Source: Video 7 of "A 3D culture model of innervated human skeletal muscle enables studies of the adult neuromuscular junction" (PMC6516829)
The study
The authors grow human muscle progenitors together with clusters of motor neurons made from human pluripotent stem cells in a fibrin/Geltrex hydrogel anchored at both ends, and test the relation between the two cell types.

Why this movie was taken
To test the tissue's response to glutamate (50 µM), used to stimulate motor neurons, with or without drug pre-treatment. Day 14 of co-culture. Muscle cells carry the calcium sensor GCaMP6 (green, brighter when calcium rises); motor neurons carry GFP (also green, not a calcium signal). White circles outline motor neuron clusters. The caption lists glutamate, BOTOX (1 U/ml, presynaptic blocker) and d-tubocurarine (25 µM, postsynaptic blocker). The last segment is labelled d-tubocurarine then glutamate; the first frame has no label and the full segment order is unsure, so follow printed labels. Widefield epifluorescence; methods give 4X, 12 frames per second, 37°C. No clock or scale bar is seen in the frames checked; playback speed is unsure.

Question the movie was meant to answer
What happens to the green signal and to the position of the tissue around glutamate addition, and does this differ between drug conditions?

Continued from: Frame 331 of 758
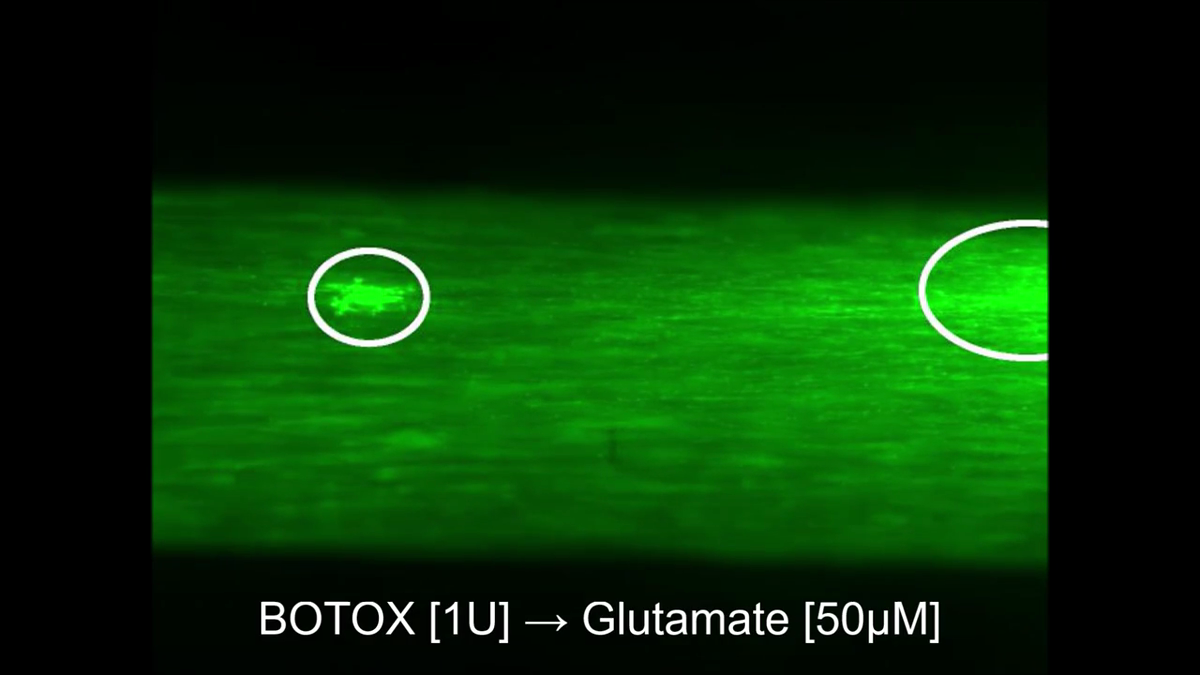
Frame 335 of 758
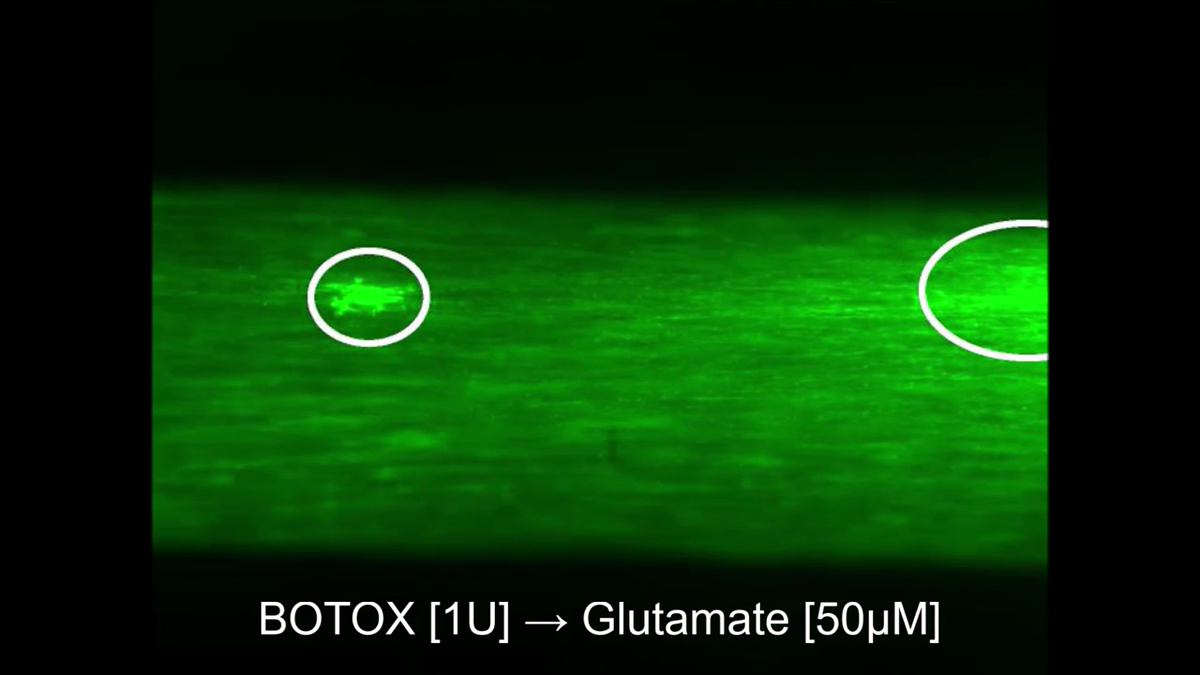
The muscle remains at rest under BOTOX, with no strip-wide GCaMP6 rise and no shift of the tissue 24 frames after the label. Fine streaks in the myotubes become slightly crisper, while the empty space beside the tissue darkens a little in the same step, so a faint haze that appeared around the time of the label has cleared; this is optical, and not a fall in muscle calcium. The smaller cluster, the dark mark and the tissue edges hold position.

With glutamate alone, the muscle was already bright and sliding well within the same wait. The continued silence modestly strengthens the case that the response needs acetylcholine release from the motor neurons, which BOTOX is known to block. Four more frames add little, though, and late arrival of glutamate or muscle that can no longer respond is still not excluded.

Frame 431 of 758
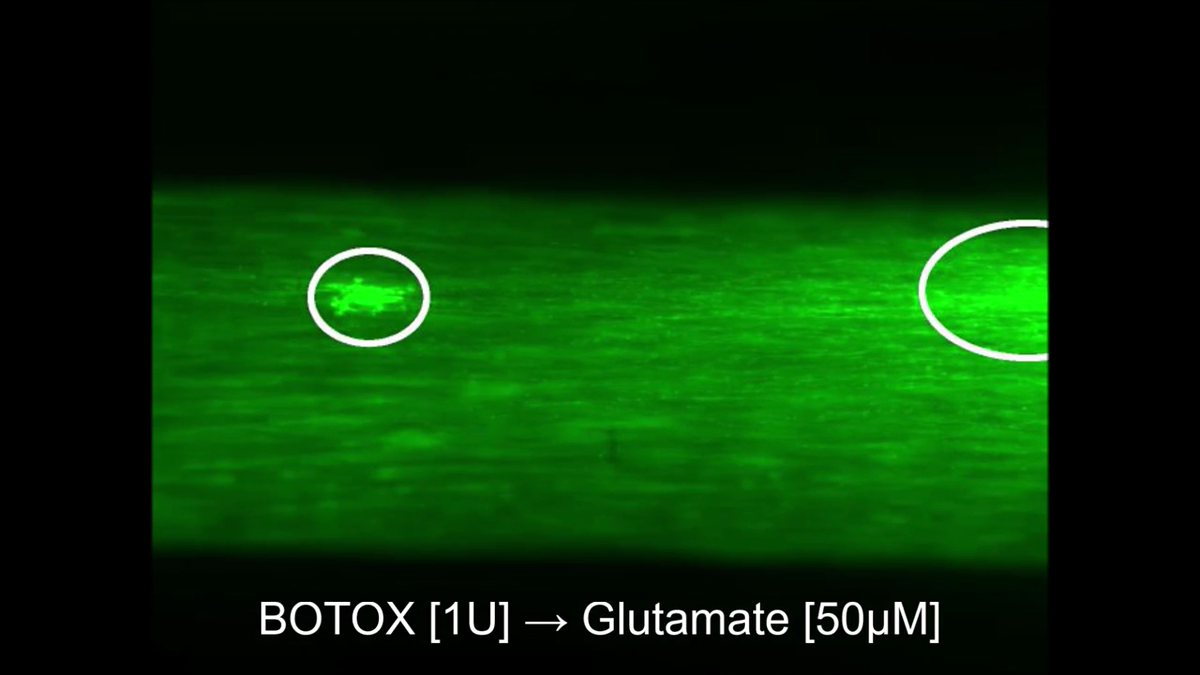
The muscle stays silent as a whole under BOTOX for 120 frames after the label, longer than glutamate alone needed for the strip to surge, slide and largely recover. Myotubes beside the larger neuron cluster keep a nearly steady GCaMP6 signal, and the clusters, dark mark and tissue edges do not shift. Late arrival of glutamate is now a weaker explanation, and blocked acetylcholine release a stronger one.

Scattered single cells and short segments are active throughout. About ten of them flash, most densely around frames 377 to 387, and some repeat: one compact cell between the clusters brightens near frames 357, 385, 411 and 433, and the rounded cell near the far edge that was lit at frame 309 does so again near frames 380 and 421. Each rises within a few frames and fades over 10 to 20 while its neighbours stay steady, so these are local calcium transients. Such events were already occurring before the label and have not become clearly more frequent, which suggests spontaneous activity independent of glutamate and of acetylcholine release. The sensor therefore still works and some cells can still mobilise calcium, perhaps unfused progenitors. This does not show that the myotubes can still contract, so fatigue remains possible.

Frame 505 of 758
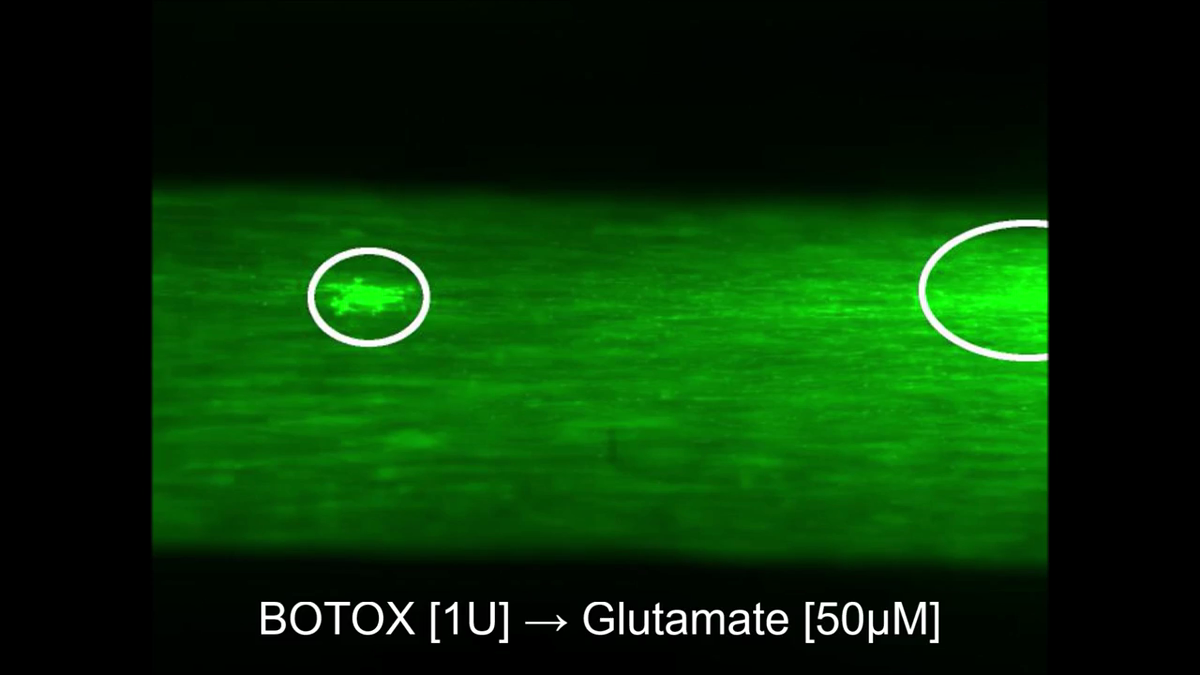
The muscle remains uncoupled from any glutamate-driven motor neuron activity. By 194 frames after the label it has been followed longer than the whole post-label stretch with glutamate alone, and the strip has shown no surge. Myotubes beside the larger cluster hold a nearly flat GCaMP6 signal, and the clusters, dark mark and tissue edges stay in place, so there is no delayed contraction either. This fits a lasting failure of acetylcholine release, as expected once BOTOX has cleaved SNAP-25.

Local calcium transients continue in about half a dozen cells and short segments, several of which repeat. A small cell off to the side of the smaller cluster away from the larger one brightens near frames 437 and 479, fading slowly after each, and the compact cell between the clusters keeps firing every 15 to 25 frames. Their neighbours stay steady and their timing differs, which favours independent release, probably from internal stores, over a focus change. At a matched detection level, such events are about as frequent after the label as before it, so glutamate does not visibly drive them. The sensor can still report calcium, although this does not prove that the myotubes remain excitable.

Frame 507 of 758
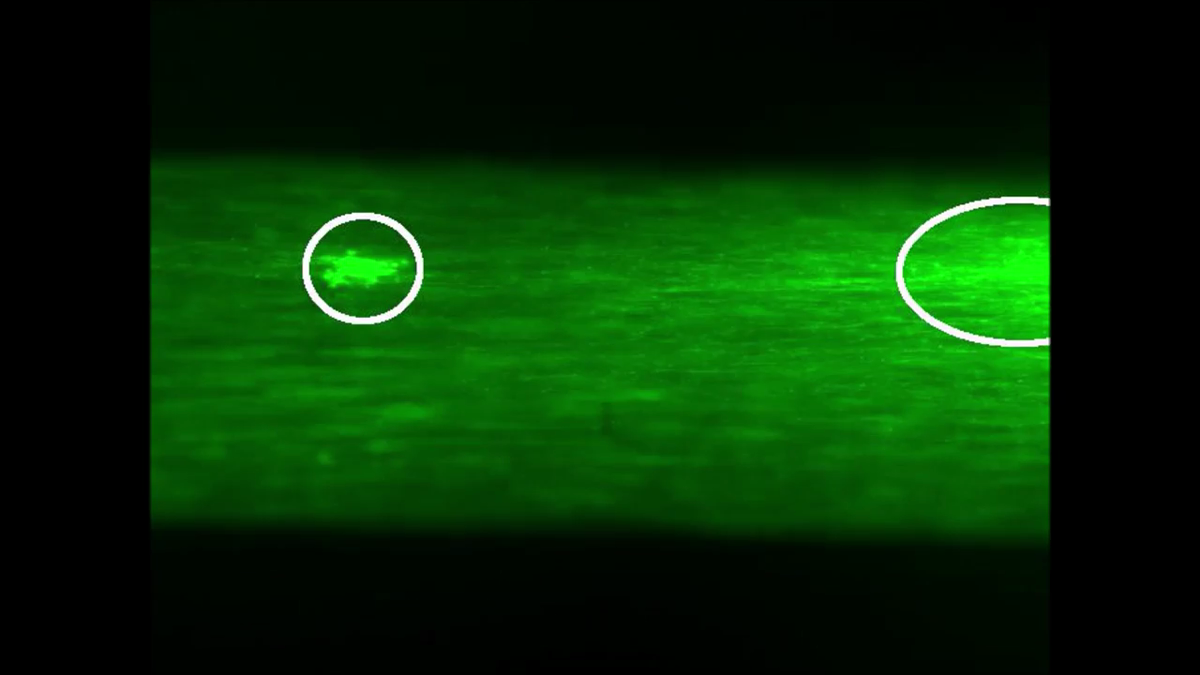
The movie has cut to a third recording, and the muscle is at rest. The myotubes show no strip-wide GCaMP6 rise. The whole strip sits differently in view, but the smaller neuron cluster and dark mark keep nearly the same spacing along the fibres, which points to reframing and not contraction. The cluster's ragged outline and the oval cell also persist, so this is probably the same tissue again. The muscle looks slightly dimmer, but calcium cannot be compared across the cut. One small rounded cell toward the far edge stands out, probably a local event.

The background places d-tubocurarine in the last segment, but no label confirms it yet. Order matters in a shared tissue: botulinum toxin type A persists in neurons and recovery can take months [PMC3202822], whereas d-tubocurarine would be expected to wash out. If BOTOX came first, silence here could not be credited to receptor block.

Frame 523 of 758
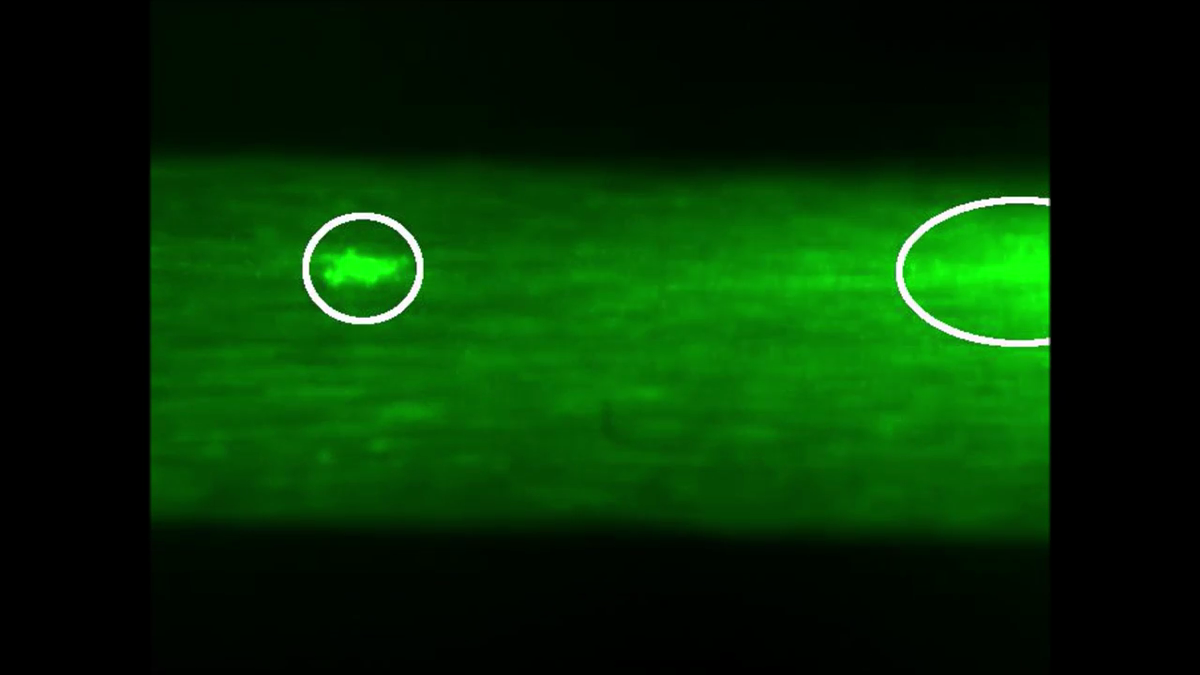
The muscle remains at rest, with no strip-wide calcium release and no contraction. GCaMP6 in the myotubes stays nearly constant, and the smaller neuron cluster, the oval cell, the dark mark and the tissue edges hold their positions along the fibre axis.

At frame 523 the myotubes abruptly lose their fine streaks across the strip without becoming brighter on average. A calcium rise should brighten fibres, not erase their detail everywhere at once without shortening them, so an optical or compression change is more likely. At the same moment a small rounded cell toward the far edge, not distinct before, starts to brighten. Blurring would weaken such a cell, so a local calcium event beginning by coincidence is plausible, but one frame cannot settle it.

No label is printed yet, so this quiet stretch is a baseline and does not test d-tubocurarine.

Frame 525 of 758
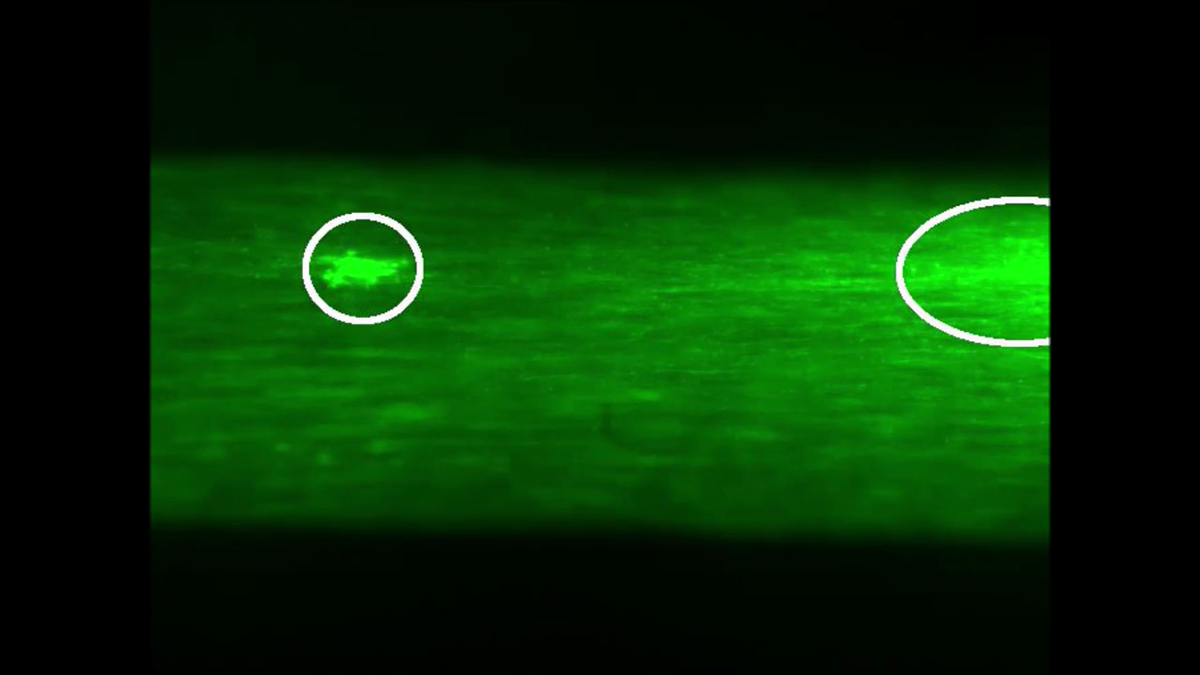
The muscle is still at rest, with no strip-wide calcium release and no shortening. The myotubes beside the larger motor neuron cluster regain most of their fine streaks within two frames, but their overall GCaMP6 level barely changes, and both clusters, the dark mark and the tissue edges stay in place. Calcium clearance by the sarcoplasmic reticulum would dim the fibres progressively, not restore detail everywhere at once, so the softening at frame 523 was probably a compression artefact or a brief focus wobble.

The small rounded cell toward the far edge that began to brighten at frame 523 is now clearly brighter than it was before the strip blurred, when detail was just as good. Returning sharpness alone cannot explain that, so it is probably having a local calcium transient. Its neighbours do not follow.

No label is printed yet, so d-tubocurarine's effect on the nicotinic receptors remains untested.

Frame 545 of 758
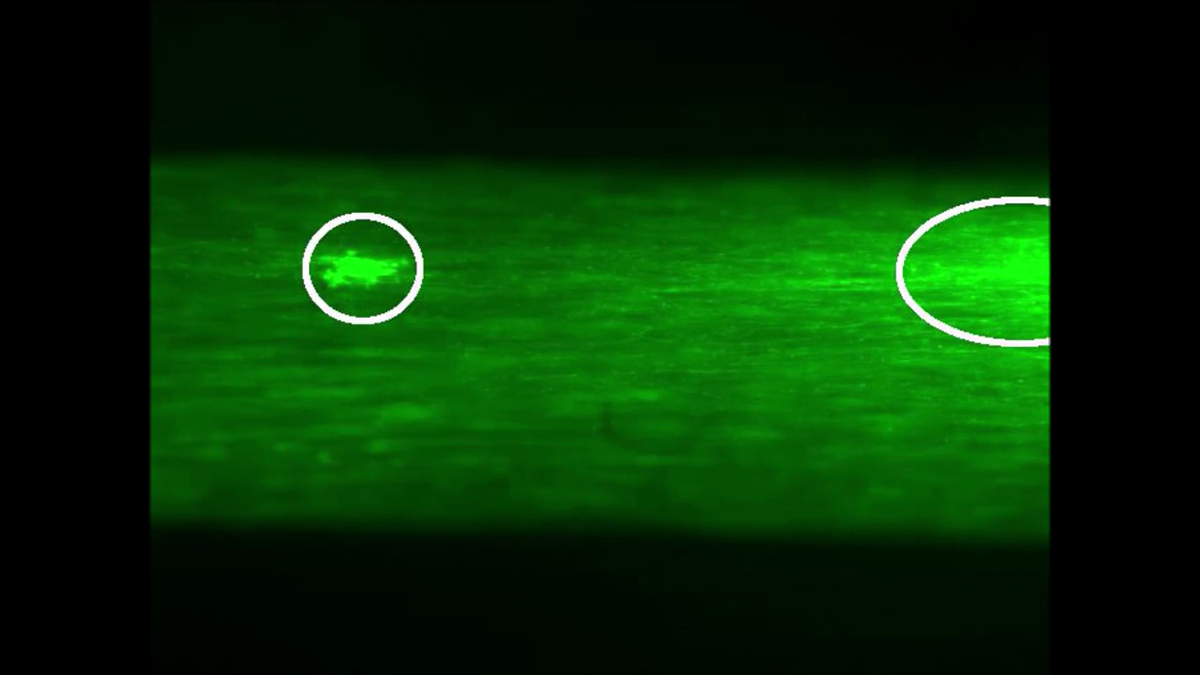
The muscle stays at rest, with no strip-wide calcium release and no contraction. GCaMP6 in the myotubes beside the larger neuron cluster is nearly flat, and the smaller cluster, the dark mark and the tissue edges hold their positions along the fibre axis. The slightly crisper streaks at the end complete the recovery from the blurred frame.

The one local change is in the small rounded cells toward the far edge, on the smaller cluster's side of the strip. The one that brightened around frame 525 peaks near frame 530 and is fading by about frame 540, and a neighbouring rounded cell dims slowly throughout, while nearby fibre detail persists. Their calcium is probably falling back to rest, more slowly than it rose. Neighbouring myotubes do not follow, so nothing suggests synaptic drive.

No label is printed yet, so this only extends the baseline. A quiet muscle is expected without glutamate and says nothing about whether its nicotinic receptors are blocked.

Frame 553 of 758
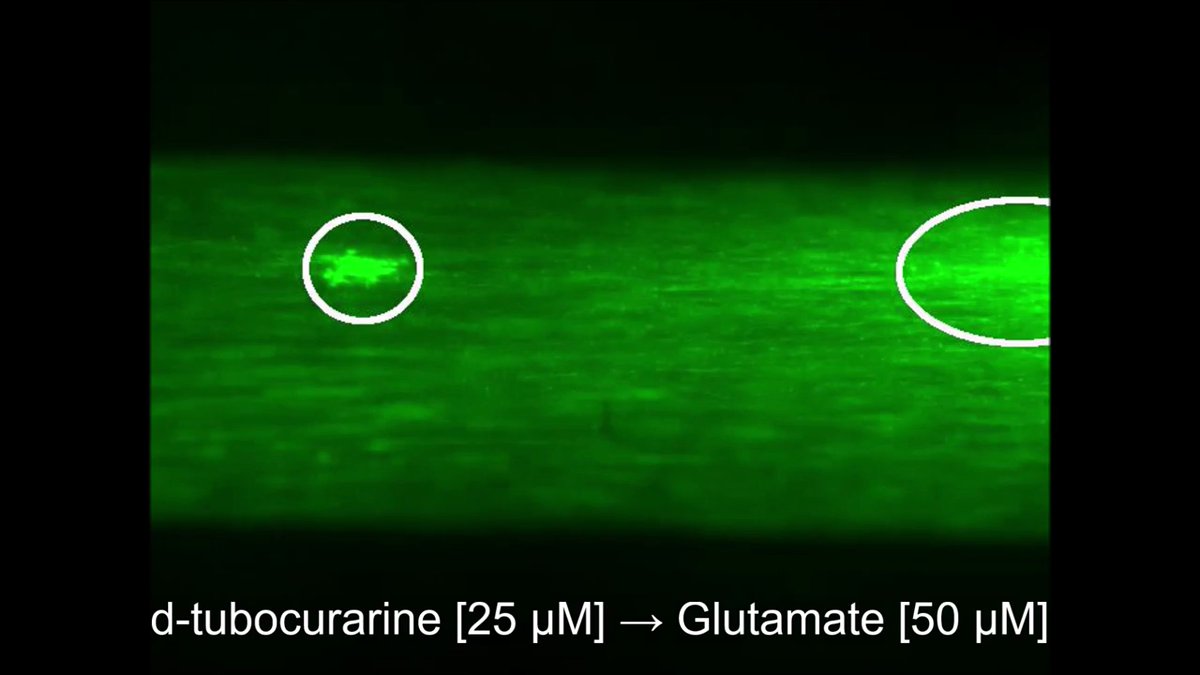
The muscle stays relaxed as the label, up from about frame 549, identifies this recording as d-tubocurarine followed by glutamate. Just before it, at frame 547, the whole field blurs and brightens for one moment, including the empty space beside the tissue, and the landmarks then reappear where they were. That is an optical disturbance, probably from adding the solution, and not calcium release. The myotubes neither brighten nor move in its wake, and their streaks are mostly back by frame 553. If it does mark the addition, physical disturbance alone does not make this muscle contract.

d-tubocurarine is known to compete with acetylcholine at muscle nicotinic receptors, and also blocks them non-competitively [PMC6319706]. Glutamate could therefore still make the neurons fire and release acetylcholine, yet the muscle membrane should not depolarise enough to trigger calcium release. That tests a different step from BOTOX. The label has been up for only about five frames, roughly when glutamate alone was just beginning to raise calcium, so the early silence proves little and a response is still possible.

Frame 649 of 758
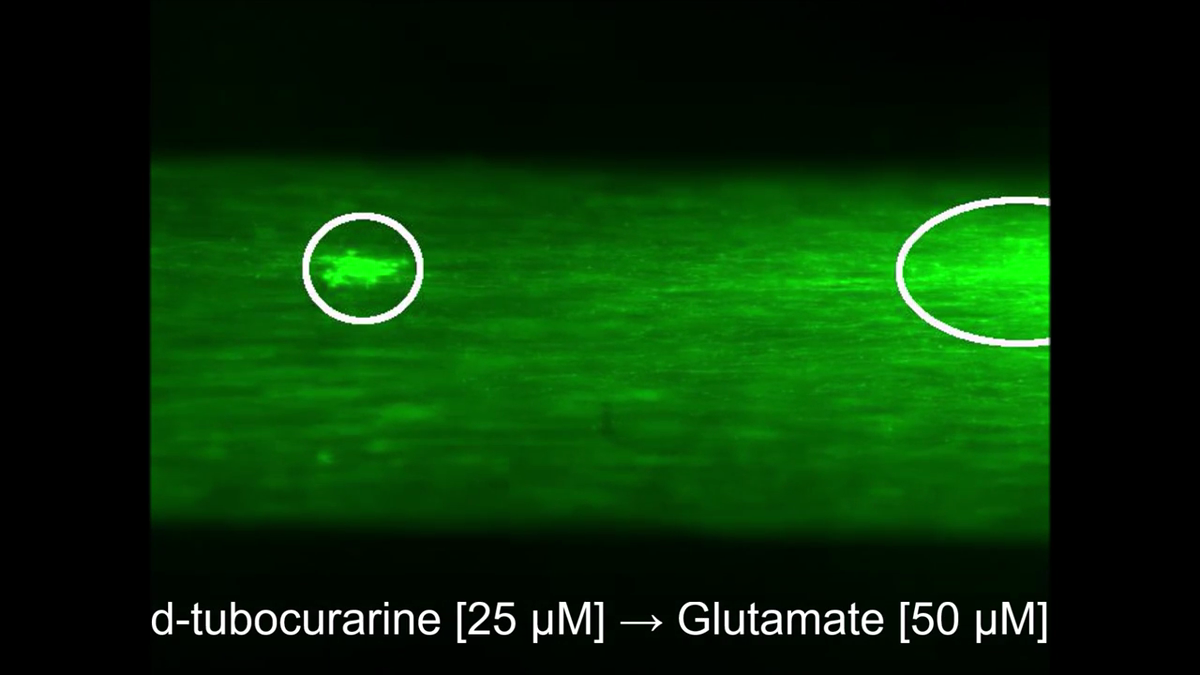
The muscle stays silent and relaxed as a whole for about 100 frames under the d-tubocurarine label, well past the point at which glutamate alone had produced a surge, contraction and much of the recovery. GCaMP6 in the myotubes around both clusters stays nearly flat, and the smaller cluster, the dark mark and the tissue edges hold position. The response that I left open at frame 553 is now unlikely.

Receptor block is the probable reason: motor neurons may still fire and release acetylcholine, but their GFP cannot show it. Together with the BOTOX silence, this points to a response that needs both acetylcholine release and nicotinic receptors, making direct action of glutamate on the muscle less likely. Fatigue or lingering BOTOX in a shared tissue is still not excluded.

About half a dozen single cells or short segments have brief calcium transients between frames 567 and 610, one of them the far-edge cell that fired before the label. Another rounded cell toward the far edge brightens from about frame 605, peaks near frame 619 and then weakens slowly. They fire at different times and their neighbours do not follow, so this is local activity that survives receptor block. It is much sparser than under BOTOX, though exposure and detection may differ between recordings.

